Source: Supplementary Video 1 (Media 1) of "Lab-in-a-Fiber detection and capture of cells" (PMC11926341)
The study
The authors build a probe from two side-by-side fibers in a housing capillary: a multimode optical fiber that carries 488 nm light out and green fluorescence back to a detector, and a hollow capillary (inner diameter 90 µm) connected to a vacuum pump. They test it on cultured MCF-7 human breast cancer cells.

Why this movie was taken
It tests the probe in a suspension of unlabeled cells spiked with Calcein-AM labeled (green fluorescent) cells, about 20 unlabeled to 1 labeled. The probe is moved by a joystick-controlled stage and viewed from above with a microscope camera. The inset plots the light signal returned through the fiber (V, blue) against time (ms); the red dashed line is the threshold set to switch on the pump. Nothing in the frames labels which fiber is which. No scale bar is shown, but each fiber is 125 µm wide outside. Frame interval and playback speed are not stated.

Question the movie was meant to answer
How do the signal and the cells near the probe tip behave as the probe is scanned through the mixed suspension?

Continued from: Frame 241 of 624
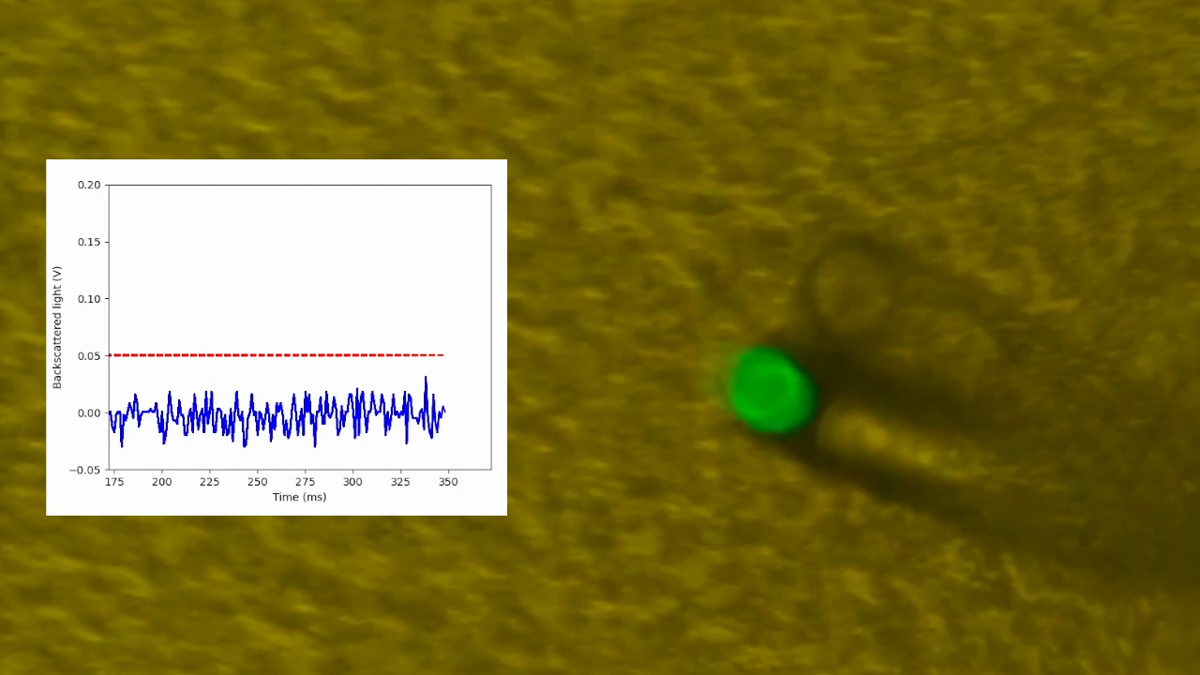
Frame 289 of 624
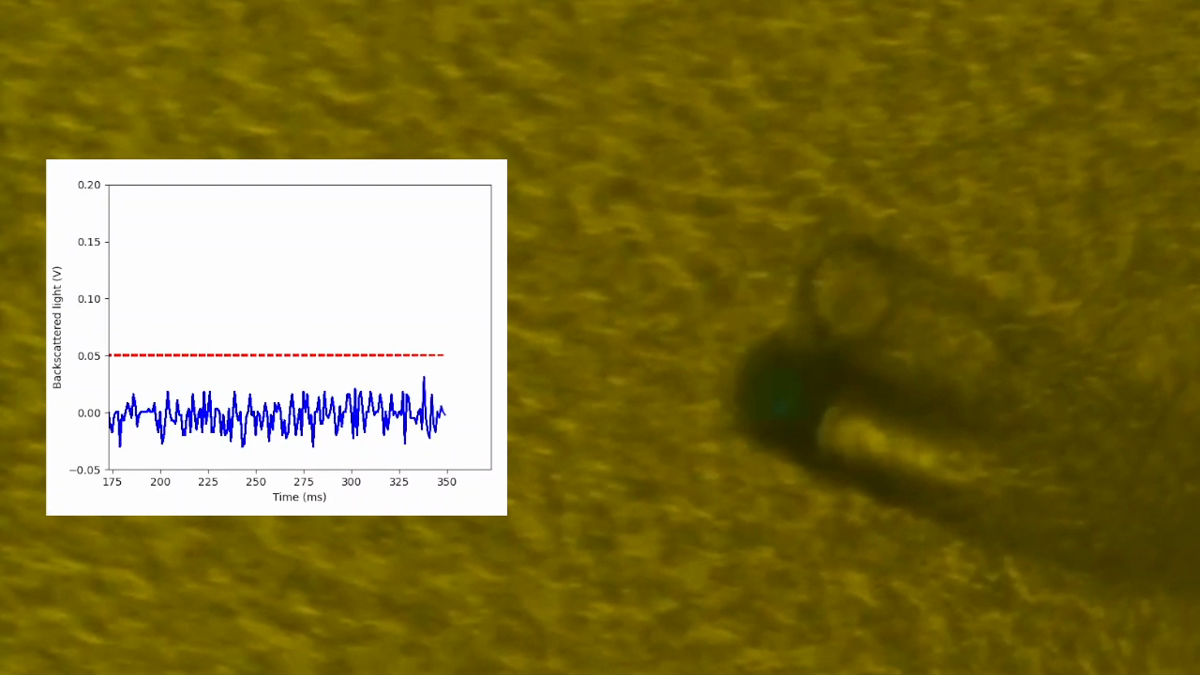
The cells did not visibly change over this interval. The neighbours of both fiber ends keep their coarse arrangement and the probe holds nearly still, so the optical fiber is probably still facing much the same patch of suspension. No cells converge on the capillary and no clearing opens, as expected if the pump is off.

The glow goes from full to nearly dark, partly returns, reaches full strength and goes nearly dark again with the cells in place, which adds support for pulsed excitation over arriving calcein-loaded cells. At its dimmest, a faint spot remains within the fiber end at the same position each time. It is probably residual light from the fiber, since a labeled cell would have to stay stuck there to look the same.

The returned signal stays near zero and its trace gains only about 1 ms, so no labeled cell has been detected, but little new suspension has been sampled.

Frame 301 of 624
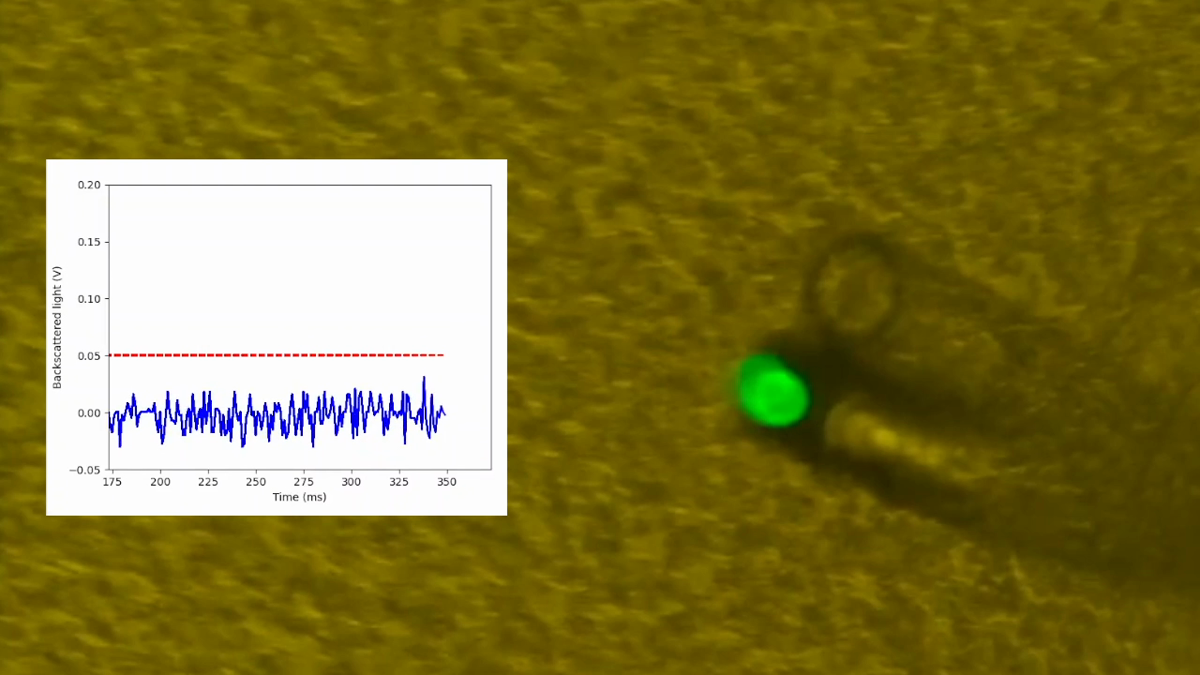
The cells and the capillary's rim come into clearer view as the probe makes a very small adjustment. Relative to the tip the cells shift by only about 6 µm, a fraction of an MCF-7 cell, and they keep their arrangement, so the optical fiber faces nearly the same patch of suspension. By frame 301 both the cells and the fiber ends are visibly sharper. Refocusing of the camera would explain most of this, but a slight change in the tip's height above the cells is also possible and would alter which of them the light reaches. No cells stream toward the capillary and no clearing opens, which gives no sign of suction.

The glow comes on, holds, goes nearly dark and returns while the neighbouring cells stay put, again fitting pulsed or gated excitation. When it returns it is slightly narrower and brighter, with the same two parts: a bright disc and a dimmer lobe on its forward side. The lobe is probably light spreading or scattering just ahead of the fiber face. Steady fluorescence from cells held there cannot be ruled out.

The trace does not advance, so this interval gives no new reading of labeled cells.

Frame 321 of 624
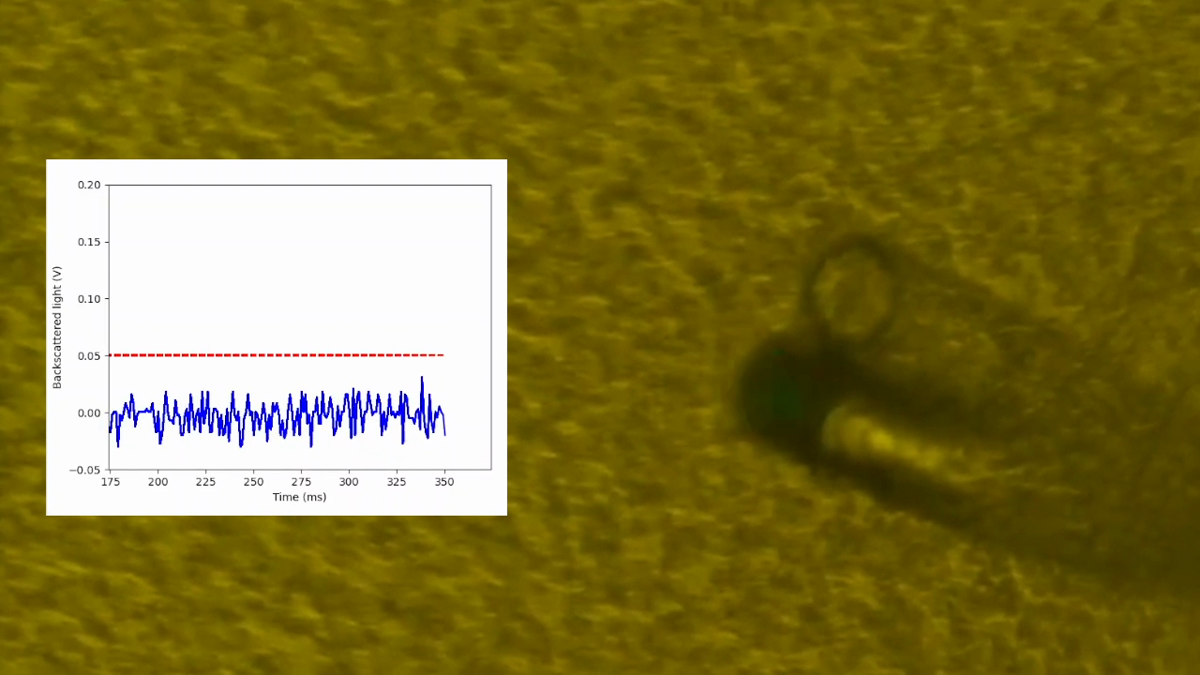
The cells did not visibly change. They keep the same coarse arrangement around both fiber ends while the probe holds still, so the optical fiber probably still faces the same patch of suspension. No cells move toward the capillary and no clearing opens, so there is still no sign of suction.

The glow goes nearly dark, returns unchanged and goes nearly dark again, as expected of pulsed or gated excitation. When it is dark, the fiber's shadowed end covers roughly the area of both the bright disc and its dimmer forward lobe. This weakens my earlier reading that the lobe is light scattered by cells ahead: much of it may come from the fiber end itself, so it says little about how far excitation reaches into the suspension.

The trace gains only about 1 ms and dips slightly below zero, within its usual fluctuation, giving no evidence of a calcein-loaded cell in the detection zone.

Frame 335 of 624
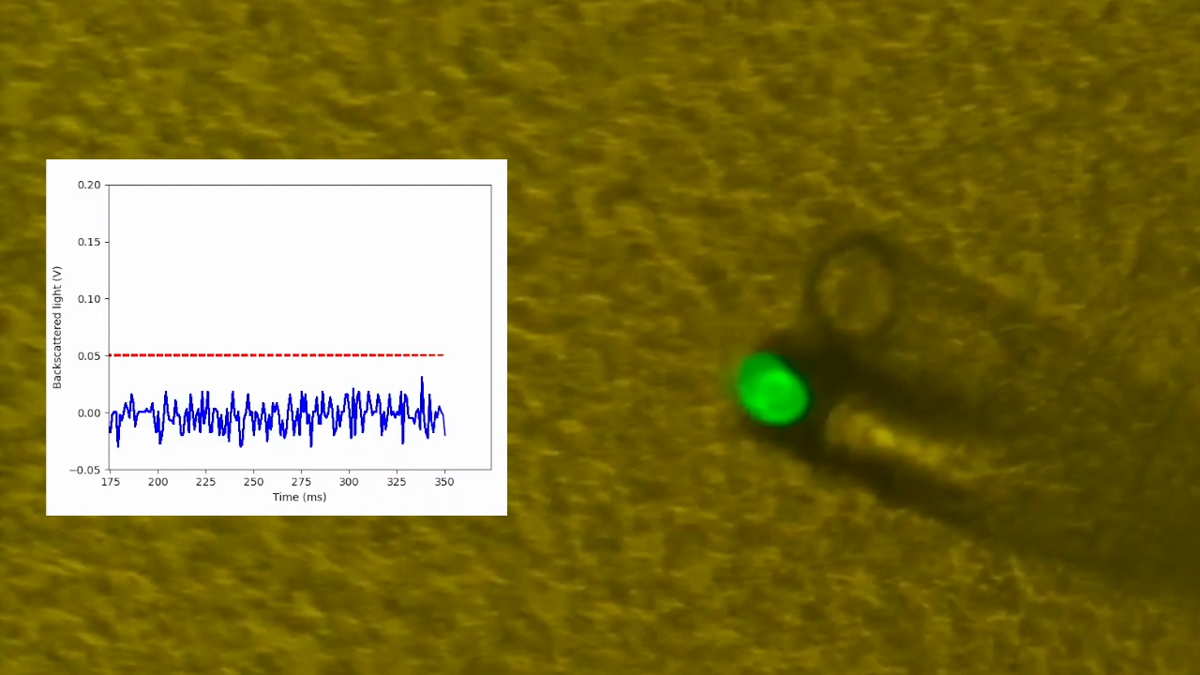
The cells did not visibly change. They keep the same coarse arrangement around both fiber ends while the probe holds still, and none moves toward the capillary, so there is still no sign of suction.

The optical fiber's glow returns abruptly to full strength and then stays steady, with the same disc, forward lobe and faint outer fringe as before, which again fits pulsed or gated excitation. Even with the light on, no cell-sized bright spot stands out in the fringe ahead of the tip. At one labeled cell in about twenty, a beam reaching many cells should often include a calcein-loaded one. Excitation therefore probably reaches only a few cells close to the face, although the bright glow could hide a labeled cell there.

The trace does not advance, so this lit period adds no reading of the returned signal and cannot settle that question.

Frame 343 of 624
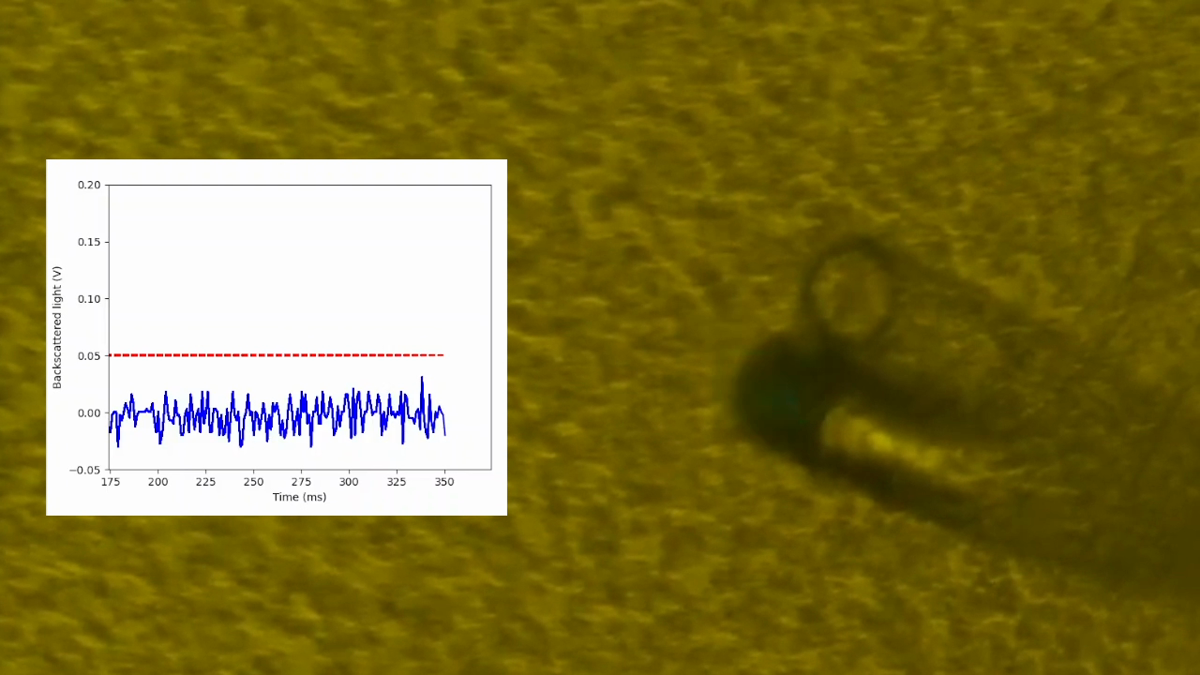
The cells did not visibly change. They keep the same coarse arrangement around both fiber ends while the probe holds still. The faint texture seen within the capillary's rim also stays in place, so there is no sign of cells being drawn into the bore, as expected if the pump is off.

The optical fiber's glow stays steady for most of the interval and then drops to nearly nothing within about three frames, again without any neighbouring cell moving, which fits gated or pulsed excitation. Calcein emits for only nanoseconds after absorbing light, so a labeled cell at the tip would go dark along with the excitation. The loss of glow therefore says nothing about whether one is there, and the faint residue inside the fiber end is probably leftover light from the fiber.

The trace does not advance, so this interval adds no reading of labeled cells.

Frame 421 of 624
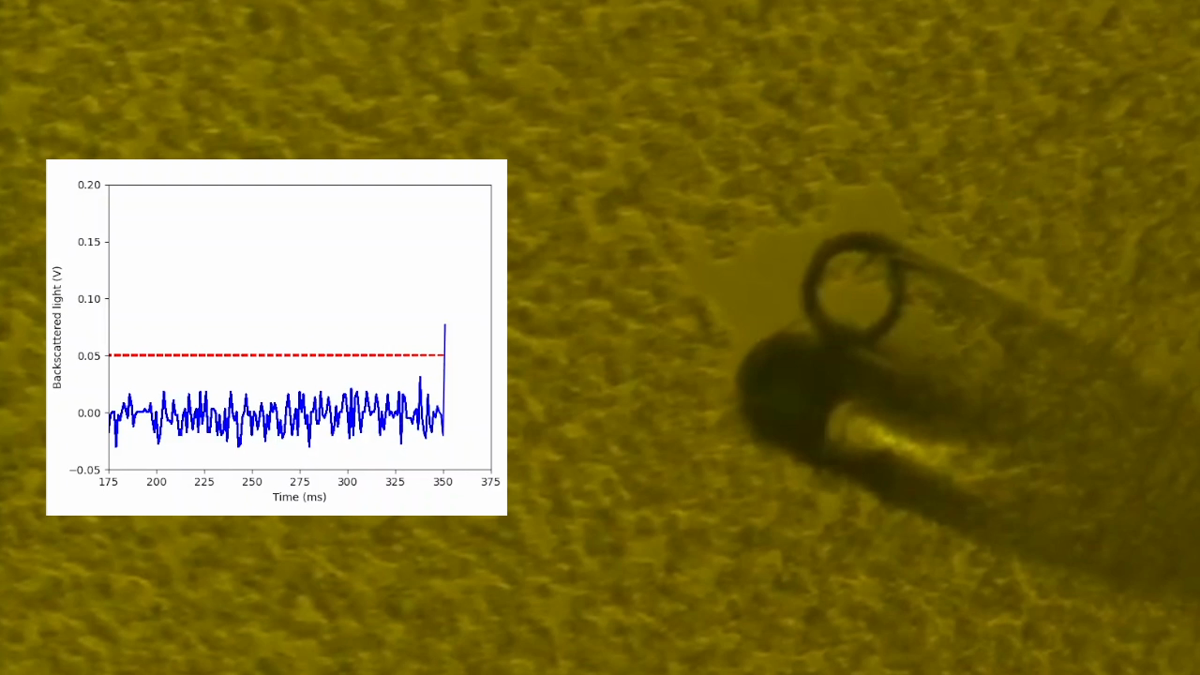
The suspension has probably yielded its first detection, and cells around the capillary have been sucked in. First the tip shifts by about 8 µm relative to the cells as the view sharpens, and the optical fiber's light flashes twice, the second time as a smaller spot at the tip's leading edge. The returned signal then jumps from near zero to about 0.08 V, drawn at frame 369, consistent with calcein fluorescence from a labeled cell in the beam. Some six frames later, the cells beside the upper fiber's rim blur and move, and by frames 379–381 they have left a cell-free patch reaching about 130 µm from it. A cell-sized body shows inside the rim at frame 381 and is gone by 383. This confirms that fiber as the capillary; outward flow should have piled cells at the border, which is not seen.

The patch could have held dozens of MCF-7 cells, so suction probably took many unlabeled neighbours too. No labeled cell can be followed into the bore, and the light stays off after the jump, so its capture is unproven. Afterward the patch neither grows nor refills, suggesting a brief pulse and remaining cells that are settled or loosely stuck together. Cells on the optical fiber's far side stay put, so the uptake was local.

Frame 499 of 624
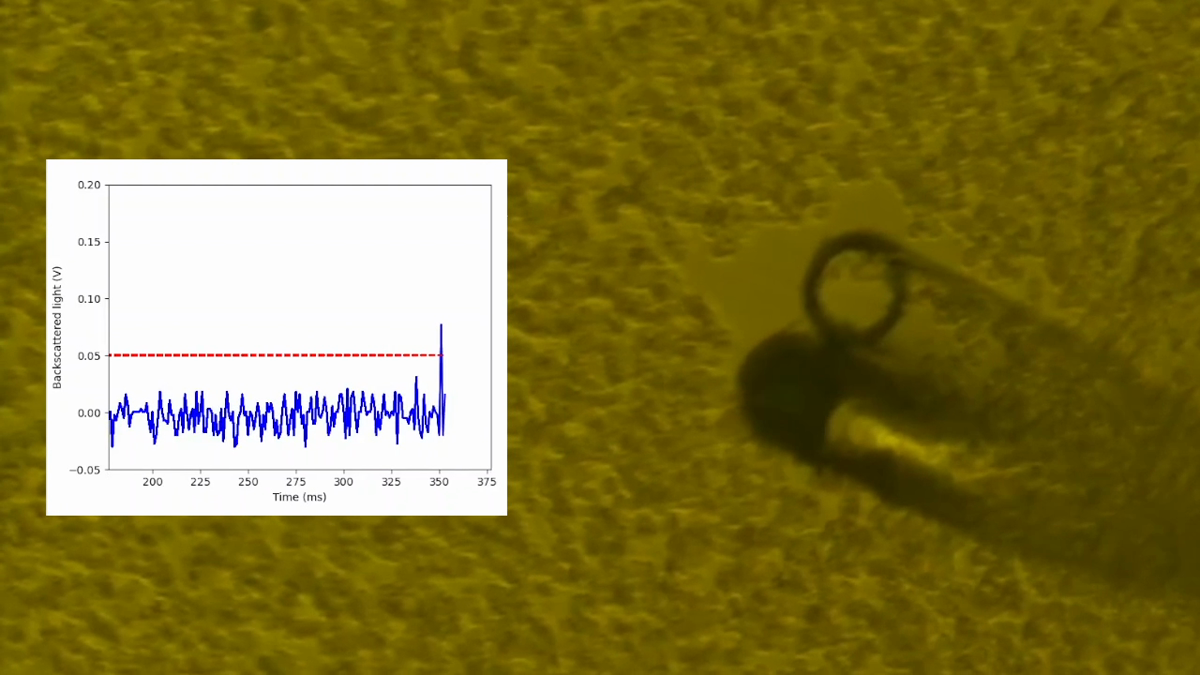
The cells near the probe have settled into a stable state after the suction event, while the returned signal has fallen from about 0.08 V to baseline, dipping to −0.02 V and ending near 0.015 V. That fits a calcein-loaded cell leaving the detection zone, perhaps into the capillary. However, the optical fiber's end is dark in these views, so a labeled cell could remain there unexcited, and its capture is still unproven. A spike lasting only a sample or two on the plot could also be electrical noise, although it is more than twice the earlier peaks.

The cell-free patch keeps its irregular border and neither grows nor refills, and no cells stream toward the bore, which supports the pump having stopped. Cells this large diffuse very slowly and, if settled, would not flow back with the medium, so the gap probably persists as a record of which neighbours were removed. The probe holds still, so no new patch is being sampled.

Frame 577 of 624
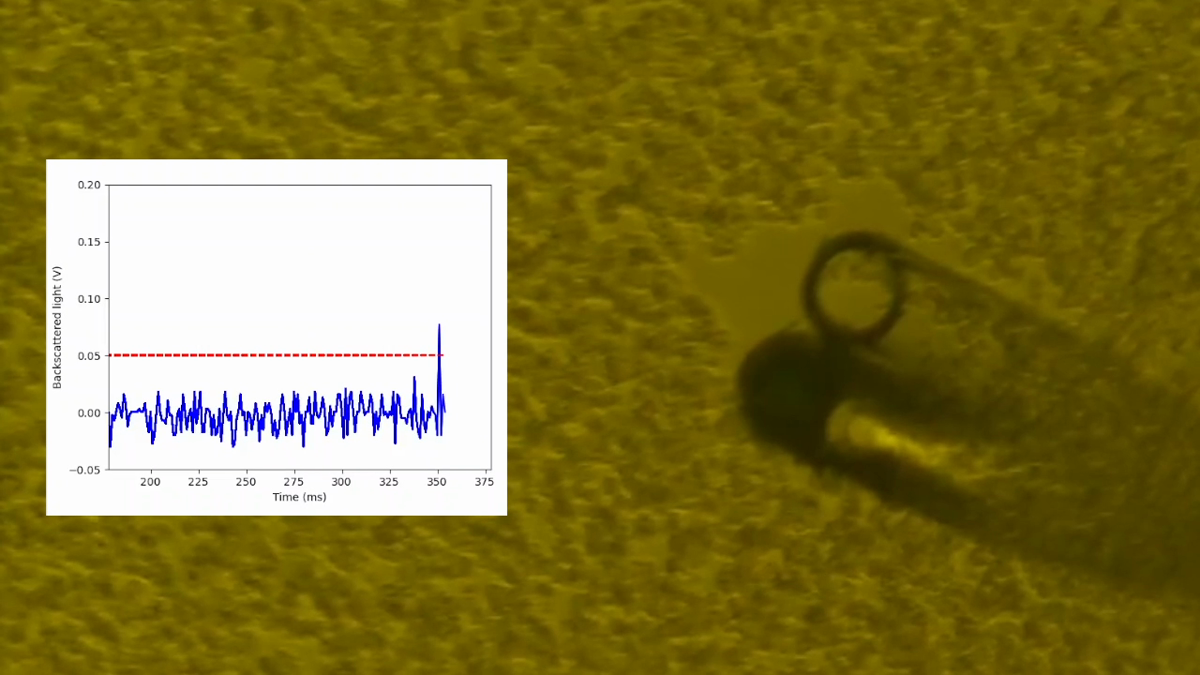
The cells did not visibly change after the suction event. The cell-free patch keeps the same irregular border and no neighbours move in to fill it, as expected if the remaining MCF-7 cells are settled or loosely stuck together and the pump is off. A small clump seen through the capillary's rim also stays in place. If it lies in the bore, there is little flow there now. If it lies beneath the capillary, suction spared some cells very close to the mouth, so the uptake was not a clean sweep.

The returned signal adds only about 1 ms and ends near zero, giving no second detection. This still fits a calcein-loaded cell having left the detection zone, but the optical fiber's end stays almost dark, with only a faint residual glow, so an unexcited labeled cell could remain there. Its capture is still unproven.

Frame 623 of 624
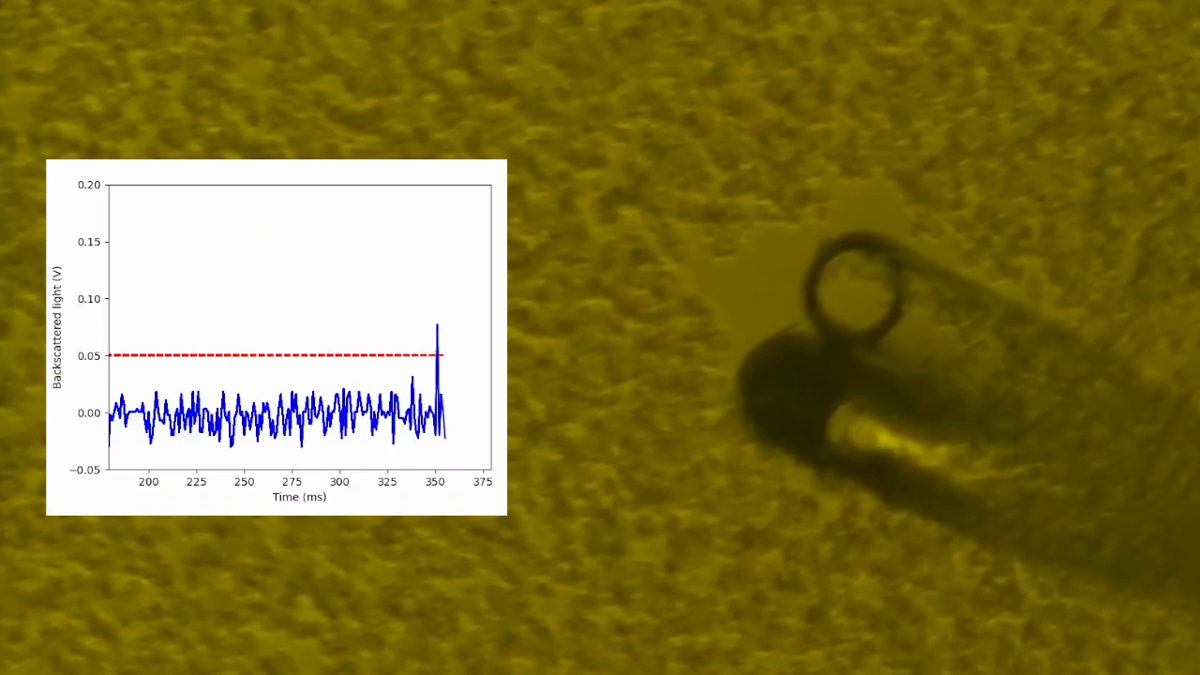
The cells did not visibly change, so the suspension ends the movie in the state the suction left it. The cell-free patch keeps its border, neighbours neither move in nor stream toward the capillary, and the small clump seen through its rim stays put, as expected with the pump off and the remaining MCF-7 cells settled or loosely stuck together.

The returned signal gains only 1–2 ms and dips to about −0.02 V, within its earlier fluctuation, so there is no second detection. My earlier reading that the return to baseline fits a calcein-loaded cell leaving now looks weak: the optical fiber's end still looks almost dark, and an unexcited labeled cell would also give a near-zero signal.

Overall, the movie shows one above-threshold signal and one local removal of many cells. This fits fluorescence-triggered uptake with unlabeled neighbours taken too, but the labeled cell's capture remains unproven.

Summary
Calcein, retained by living, pre-stained MCF-7 cells, should fluoresce under 488 nm light from the optical fiber; a returned signal above 0.05 V should start suction through the neighbouring capillary. Between frames 55 and 107 the probe was scanned about 120 µm relative to the cells, which slid past as one undisturbed block. It then stayed almost still over one patch, with only small adjustments of about 6–8 µm (frames 289–301 and 343–373) as cells and tip came into sharper focus. The signal stayed below about 0.03 V until then. The glow at the fiber's end went on and off many times from frame 97 while cells stayed put, so it was probably gated or pulsed light rather than arriving labeled cells. At frame 369 the signal jumped to about 0.08 V. From about frame 375 cells beside the capillary moved, and by frames 379–381 they had vanished out to about 130 µm from its rim. Suction drawing them into the bore is the likely cause. The signal then fell to baseline, the light was not seen again, and the patch neither grew nor refilled through frame 623. The plot advances only about 11 ms over the whole movie, so real durations are unknown.

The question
Partly answered. The signal fluctuated around zero while the probe swept past about one fiber width of suspension and then paused (frames 1–367). It crossed threshold once (frame 369), and about six frames later a local cell-free patch began to open. The signal returned to baseline, and the patch persisted (frames 421–623). This fits fluorescence-triggered suction that takes many unlabeled neighbours with any labeled cell. Three points remain open. The plot gained only one point during the main sweep, and the crossing came after the scan had stopped, so this hardly tests detection during scanning. No labeled cell was seen at the tip or followed into the bore, so its detection and capture are inferred. With one event and an unreliable time axis, the movie gives the order of signal and suction, not a calibrated trigger delay or false-trigger rate.

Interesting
First, the patch keeps a ragged border without refilling. Remaining cells may be settled, or held together by E-cadherin contacts, which MCF-7 cells can form when they aggregate [PMC3996324]. I am confident of the persistence, unsure of the cause. Repeating suction after calcium chelation or gentle agitation, with side-view imaging, would separate these.

Second, removal centred on the capillary, while many cells ahead of and on the far side of the optical fiber remained. The illuminated and suction zones may overlap incompletely, so a detected cell could be left behind. The asymmetry is clear, the consequence a guess. Imaging calcein before and after suction, and counting labeled cells in the aspirate, would test it.

Third, in a one-in-twenty mixture no crossing was plotted during the 120 µm sweep, and the only one followed small adjustments of the tip. The detection zone may reach only cells very close to the face; modelling of single-fiber probes found collection best at contact [PMC3214156]. Sparse sampling, or variable calcein loading through esterase activity, leakage or efflux, could equally explain it. The glow narrowed before the crossing, but camera refocusing could do that, so confidence is low. Stepping the tip toward a known labeled cell, with flow cytometry of the stained cells, would distinguish these.

